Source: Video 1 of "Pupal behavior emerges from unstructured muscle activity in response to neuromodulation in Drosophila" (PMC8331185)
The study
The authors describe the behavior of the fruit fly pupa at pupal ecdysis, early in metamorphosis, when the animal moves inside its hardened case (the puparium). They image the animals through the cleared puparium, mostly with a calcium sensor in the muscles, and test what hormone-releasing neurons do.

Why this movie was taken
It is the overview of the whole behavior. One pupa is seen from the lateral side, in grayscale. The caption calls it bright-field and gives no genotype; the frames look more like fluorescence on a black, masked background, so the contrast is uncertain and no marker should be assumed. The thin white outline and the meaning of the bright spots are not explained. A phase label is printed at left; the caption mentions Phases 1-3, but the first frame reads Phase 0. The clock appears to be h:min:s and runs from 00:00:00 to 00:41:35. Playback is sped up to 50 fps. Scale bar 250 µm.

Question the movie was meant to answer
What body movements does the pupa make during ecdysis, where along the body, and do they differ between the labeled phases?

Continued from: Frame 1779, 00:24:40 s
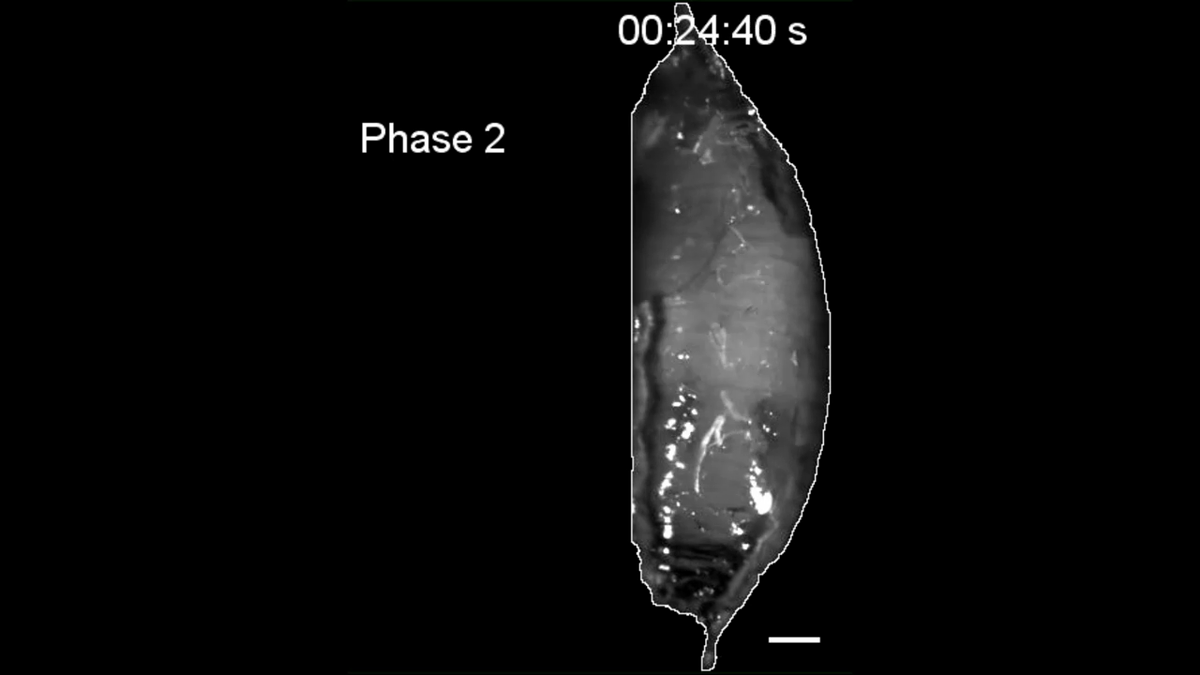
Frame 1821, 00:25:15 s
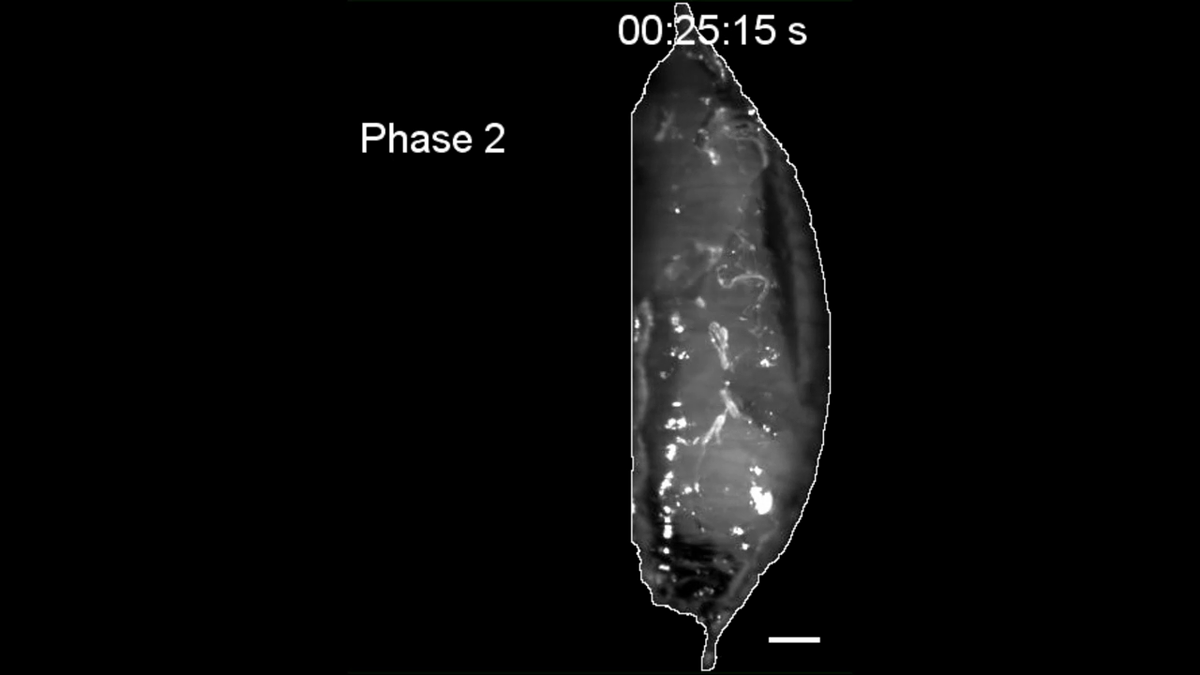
The pupa sends the swelling gathered in its mid-body toward the head, giving the clearest evidence so far of a tail-to-head abdominal wave. Transient bright patches flank the rear forked thread at 24:50, then the mid-body at 24:55, while the dark side pocket moves headward and narrows. Mid-body threads sharpen as the swelling passes and the front tip refills. This order fits circumferential muscles squeezing successive segments and driving hemolymph forward. The patches could be folded cuticle scattering light or muscle calcium, so the wave of contraction itself remains inferred.

From 25:00 the flow turns back: a long gap opens beside the anterior body and lengthens tailward, while the rear swells and its forked thread fades by 25:15. Rear refilling now comes about 50 s after the last, so the earlier 35 s cycle was not fixed. The gap probably separates body from old cuticle or case, but no everted head is distinct.

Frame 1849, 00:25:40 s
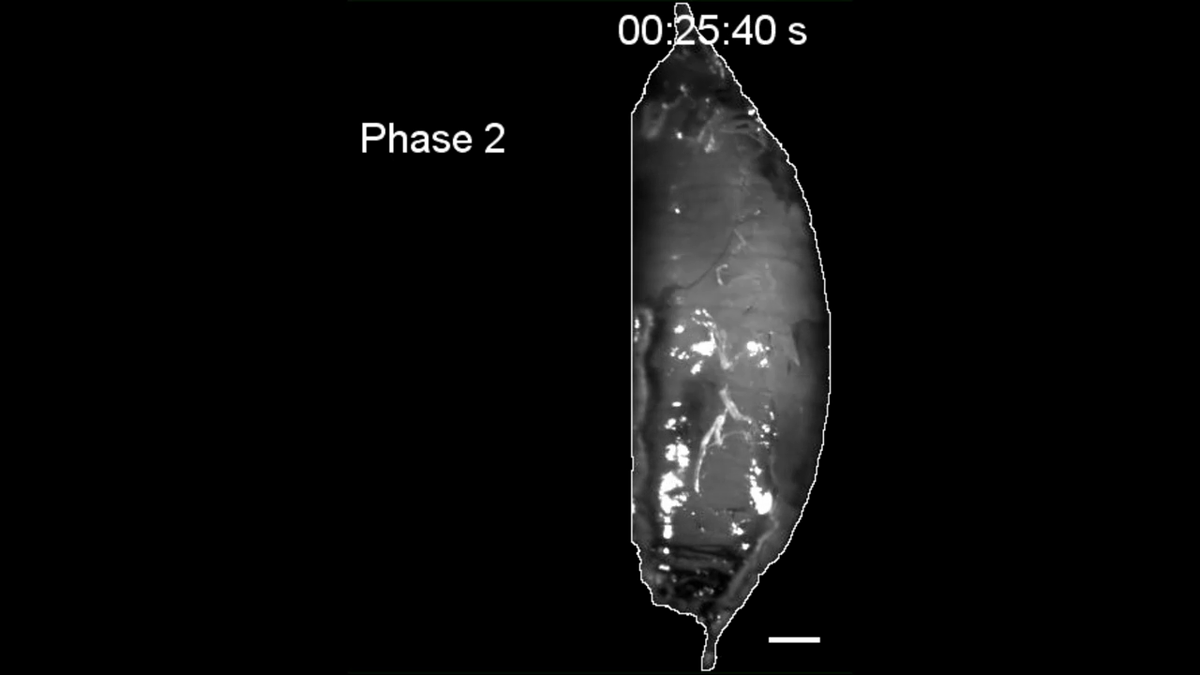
The pupa launches another tail-to-head squeeze, so these waves now look like a repeated motor pattern. The rear stays swollen until 25:25, with its forked thread faint. By 25:30 it narrows, the thread sharpens and bright patches flank it. By 25:40 patches flank the next thread headward, while the mid-body swells to the case and closes the side gap progressively from its tailward end. Circumferential muscles of successive segments probably drive hemolymph forward, about 40 s after the previous wave.

The patches are an imperfect proxy: some appear on one side of the mid-body by 25:20, before the rear narrows, and others persist behind the front. They could be light scattered by folded cuticle or muscle calcium.

As before, the front tip stays dark and exposes loose strands, so its tissue remains drawn back as the wave approaches. An oblique dark line now crosses the anterior body, perhaps a fold. No everted head is distinct.

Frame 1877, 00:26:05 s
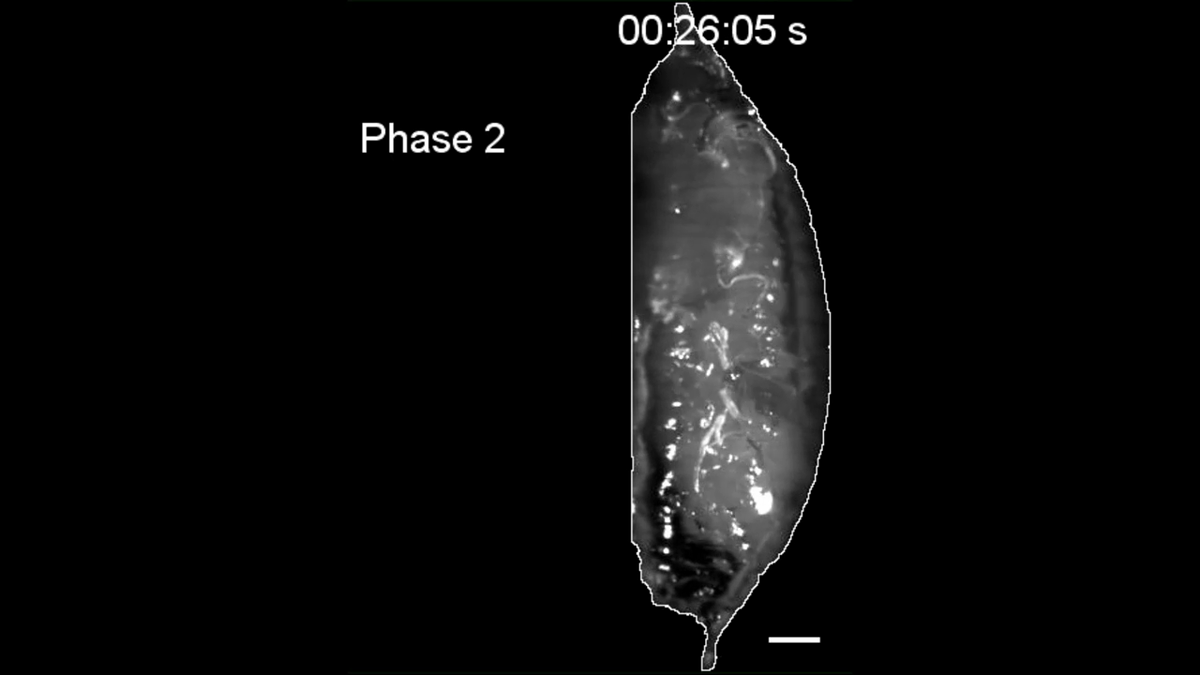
The pupa carries this squeeze into the front half, then rebounds as its rear begins to refill. As the mid-body swelling passes headward, patches beside its thread fade by 25:45, and a curved thread farther forward sharpens from 25:50 to 25:55. A gap then opens beside the anterior body and lengthens tailward to 26:05, as hemolymph and soft tissue apparently flow back.

At 26:05 the returning tissue fills mainly one flank of the rear, the forked thread is still bright, and the cavity at the opposite rear corner is enlarging. The uneven return suggests one-sided contraction or roll, although refilling may simply be at an early stage.

The large rear patches shift inward by 25:50 and break into scattered specks, as wrinkling cuticle might, though muscle calcium is not excluded. The oblique dark line disappears by 25:55, fitting a temporary fold. Loose strands curl near the front, where the tip stays dark, and no everted head is distinct.

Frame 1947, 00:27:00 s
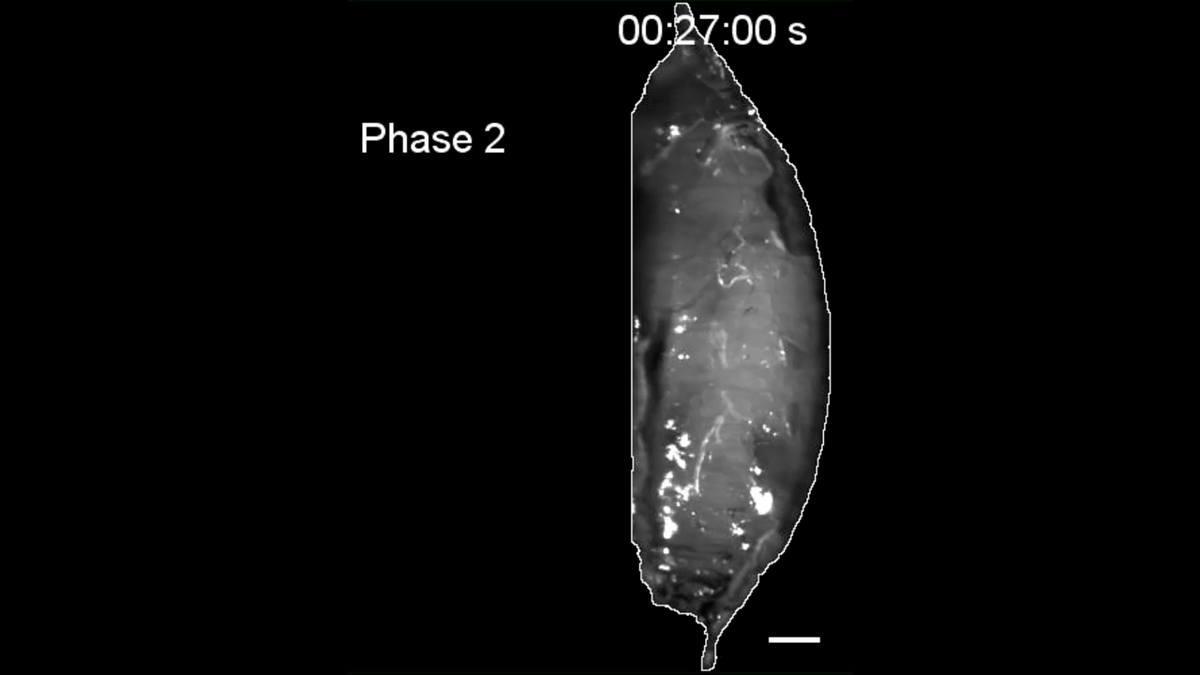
The pupa refills its rear, contracts briefly along both flanks, then begins another tail-to-head squeeze. By 26:15 the rear rounds out and its forked thread dims, and by 26:30 soft tissue bulges toward the tail. From 26:35 to 26:45 bright patches crowd the rear and mid-body on both flanks together, probably a separate, broader contraction. The swelling then advances headward from 26:45 to 27:00, fading mid-body threads and closing the side gap. The dark waist pocket again moves tailward, so flow along the flanks is not simply headward.

At the front, strands and the bright-edged lobe slide tailward between 26:05 and 26:20 and smooth tissue fills the tip, as it did at 24:15. From about 26:40 the lobe creeps back headward and the tip begins to darken. The filling coincides with rear relaxation, so returning hemolymph alone does not explain it; front muscles may relax too, or the whole soft body may shift. Tissue that fills the tip twice and twice draws back is moving freely beneath loosened cuticle. A head already everted could do this, but no head outline is distinct.

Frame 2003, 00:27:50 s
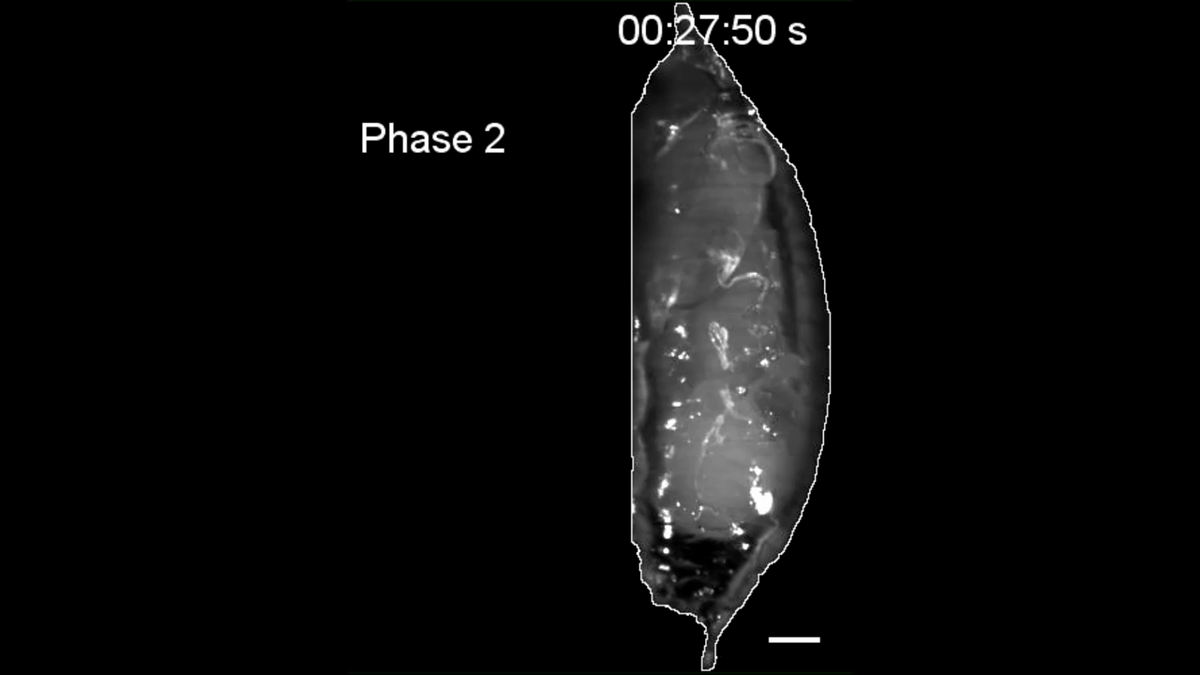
The pupa carries this squeeze through the abdomen, more slowly than before. Bright patches cluster beside the rear forked thread until 27:10, reach the mid-body thread by 27:20, linger there to 27:30 and extend to the curved anterior thread by 27:40. Ahead of them, the anterior thread fades as tissue swells; behind them, threads sharpen. This order again fits successive segments driving hemolymph headward. The patches form mainly on one flank of the mid-body before both sides brighten, so contraction may be uneven, although folded cuticle could also explain this.

By 27:40 the anterior side gap lengthens tailward, and by 27:50 the rear is refilling and its forked thread dims. The rounded rear still stops short of the tail, leaving a dark cavity, as it did early in the previous refill.

At the front, the bright-edged lobe has moved back headward by 27:10 to 27:20, some 0.15 to 0.2 mm from its position at 26:20, and the tip darkens again to 27:40. The tailward slide of old lining was therefore temporary and reverses as the squeeze reaches the front. No head outline is distinct.

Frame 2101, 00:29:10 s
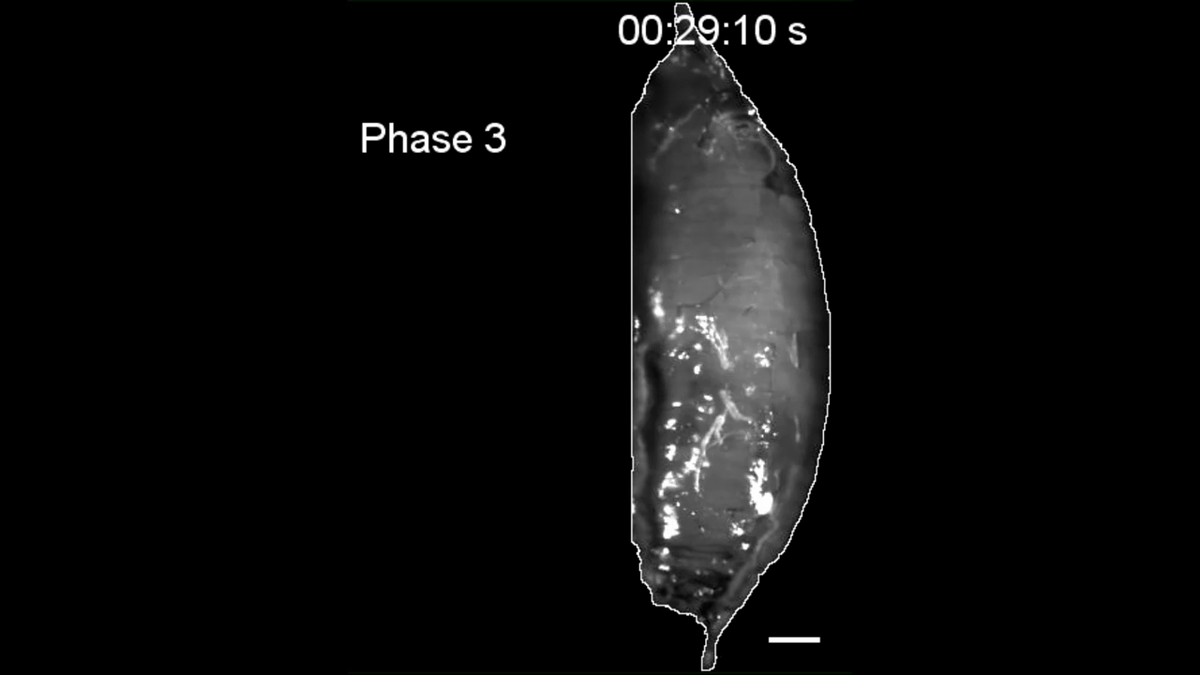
The pupa enters Phase 3 at 29:10 as another tail-to-head squeeze fills its front half, so the label change brings no obvious break in the movement yet. The rear first keeps refilling: by 28:15 tissue bulges back toward the tail, mainly on one flank. The rear retracts by 28:30, while a dark band across the waist becomes a one-sided pocket by 28:40. This false start suggests uneven or poorly coordinated contraction. Meanwhile, from 28:20 to 28:45, smooth tissue fills the front tip and the bright-edged lobe slides tailward for the third time, about two minutes after the last; both reverse by 29:10.

By 28:55 patches cluster on one rear flank and the mid-body meets the case. By 29:10 they extend on both flanks to the mid-body thread, the curved anterior thread has faded, and the side gap has shrunk to a pocket near the front. Hemolymph is probably driven headward.

Phase 2 has lasted 7 min, close to the 6 min of swinging measured in freed pupae (PMC8716061). Head eversion normally precedes the stretch-compressions of Phase III, so it would be expected by now, but no everted head is distinct.

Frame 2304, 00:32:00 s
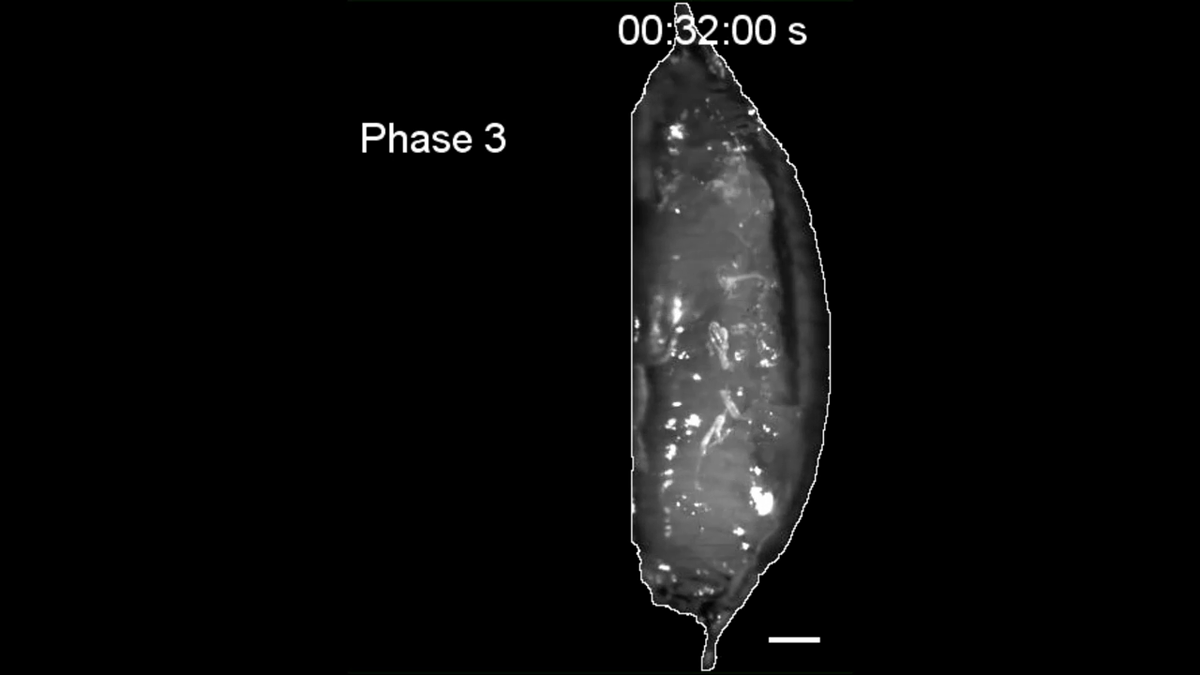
The pupa slows its pumping in Phase 3, and one cycle now seems to run toward the tail. The rear withdraws at 29:35, 30:25 and 31:30 and refills between, about a minute apart. Before the second, a dark gap beside the mid-body at 29:50 spreads tailward along one flank, its center moving about 0.5 mm by 30:25, when the rear makes its deepest withdrawal of the phase so far. A contraction or bend travelling from front to rear would do this; in other work Phase III consists mainly of anterior-to-posterior stretch-compressions, mixed at first with swings (PMC5720592). At 31:30 the mid-body swells as its threads fade; by 32:00 those threads sharpen and a gap runs beside the front half, as expected when fluid flows back after abdominal muscles relax.

The front tip stays dark until 31:10, when it suddenly empties further: the long-visible strands vanish, a different cluster of bright spots appears, and the dark space is largest until 31:30. At 32:00 smooth tissue begins to refill it. The front tissue is therefore first drawn back and then returns. The similar fillings in Phase 2 all reversed, so this is not evidence that the head everts now, and no head outline is distinct.

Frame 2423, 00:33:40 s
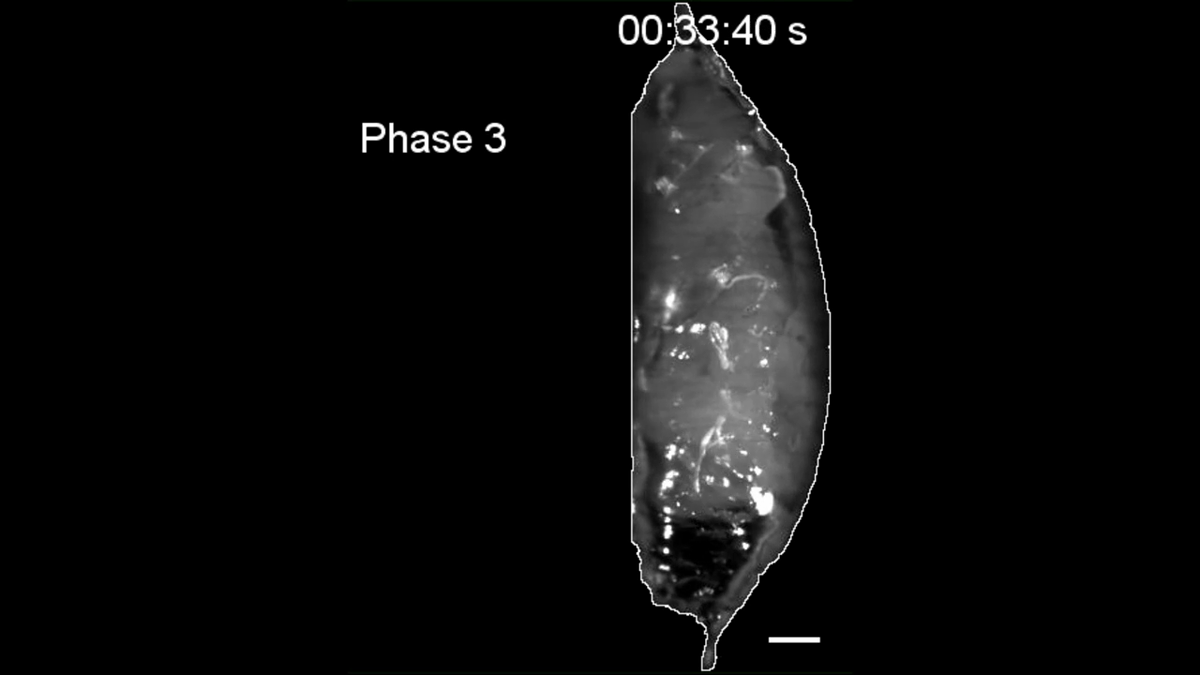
The pupa fills the tip of its case again and holds it filled, while a tailward wave ends in another deep rear withdrawal. At 32:05 smooth tissue occupies the tip and the bright-edged lobe beside the anterior body jumps about 0.25 mm tailward. The lobe resembles the one seen in Phase 2, so it is not new. It creeps most of the way back headward by 33:20 with its rim dimmer, but unlike before the tip stays filled. Anterior tissue may now press more steadily into the tip, perhaps as an everted head would, but the lobe could be an appendage or bunched cuticle and no head outline is clear.

Behind it, a gap opens along one flank at mid-body by 33:05 and moves tailward, its center shifting about 0.5 mm to the rear by 33:30; the rear then makes one of its deepest withdrawals at 33:40. This repeats the order seen before the withdrawal at 30:25 and fits the anterior-to-posterior stretch-compressions of Phase III (PMC5720592). The mid-body swells against the opposite case wall as hemolymph is displaced from the rear.

Two rows of spots and the forked thread hold their positions as the abdomen leaves, supporting their attachment to shed cuticle or case. Transient patches around the thread still cannot distinguish wrinkling from muscle activity.

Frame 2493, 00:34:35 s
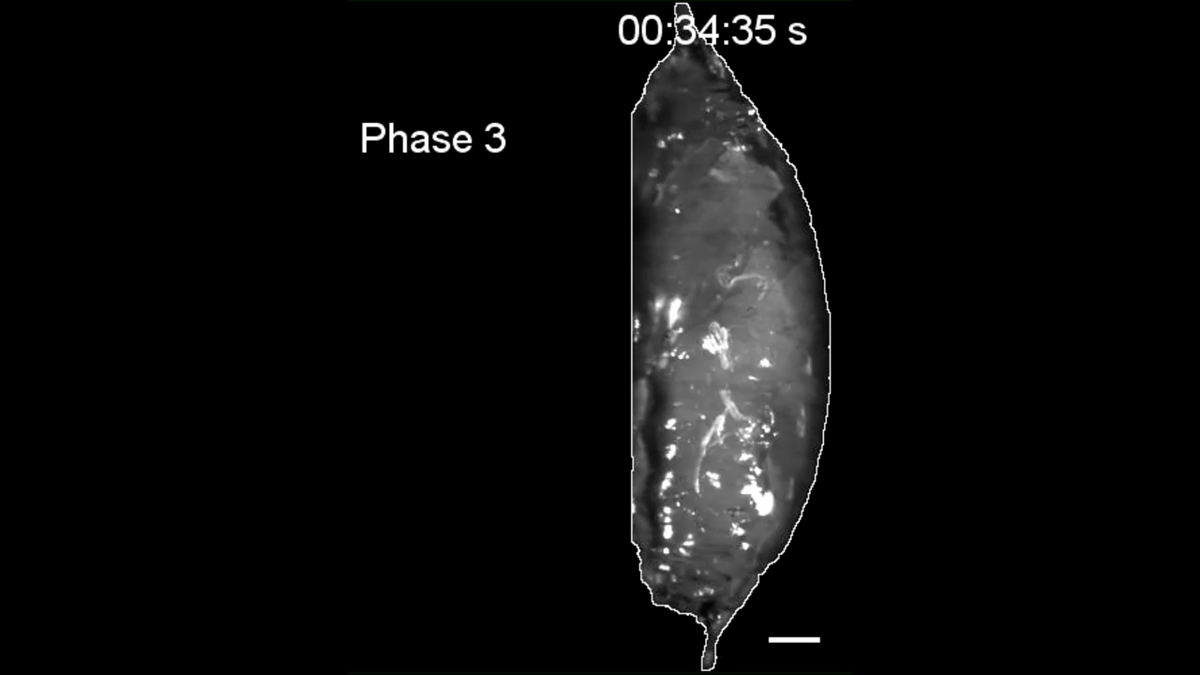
The pupa lets its deeply withdrawn rear return in two steps, then starts another squeeze. Within 10 s the rear regains much of the tail cavity, but it stays slender, with its forked thread bright, until 34:10. By 34:20 it swells, dimming the thread, while a one-sided dark pocket marks the waist. This fits hemolymph flowing back after the rear muscles relax, helped by constriction farther forward.

By 34:35 the rear has narrowed off one flank, yet it reaches the tail rather than pulling away. Circumferential contraction could lengthen as well as squeeze it. Patches crowd the forked and mid-body threads, while swelling closes the anterior side gap from its tailward part, suggesting another headward wave.

The front stays filled through the deep withdrawal, then changes with this squeeze: by 34:35 its tip darkens, specks and strands appear ahead of the lobe, and the bright rim fades. After about two and a half minutes the tissue has drawn back from the tip once more. Front tissue therefore remains mobile, and its filling of the tip cannot by itself mark settled head eversion.

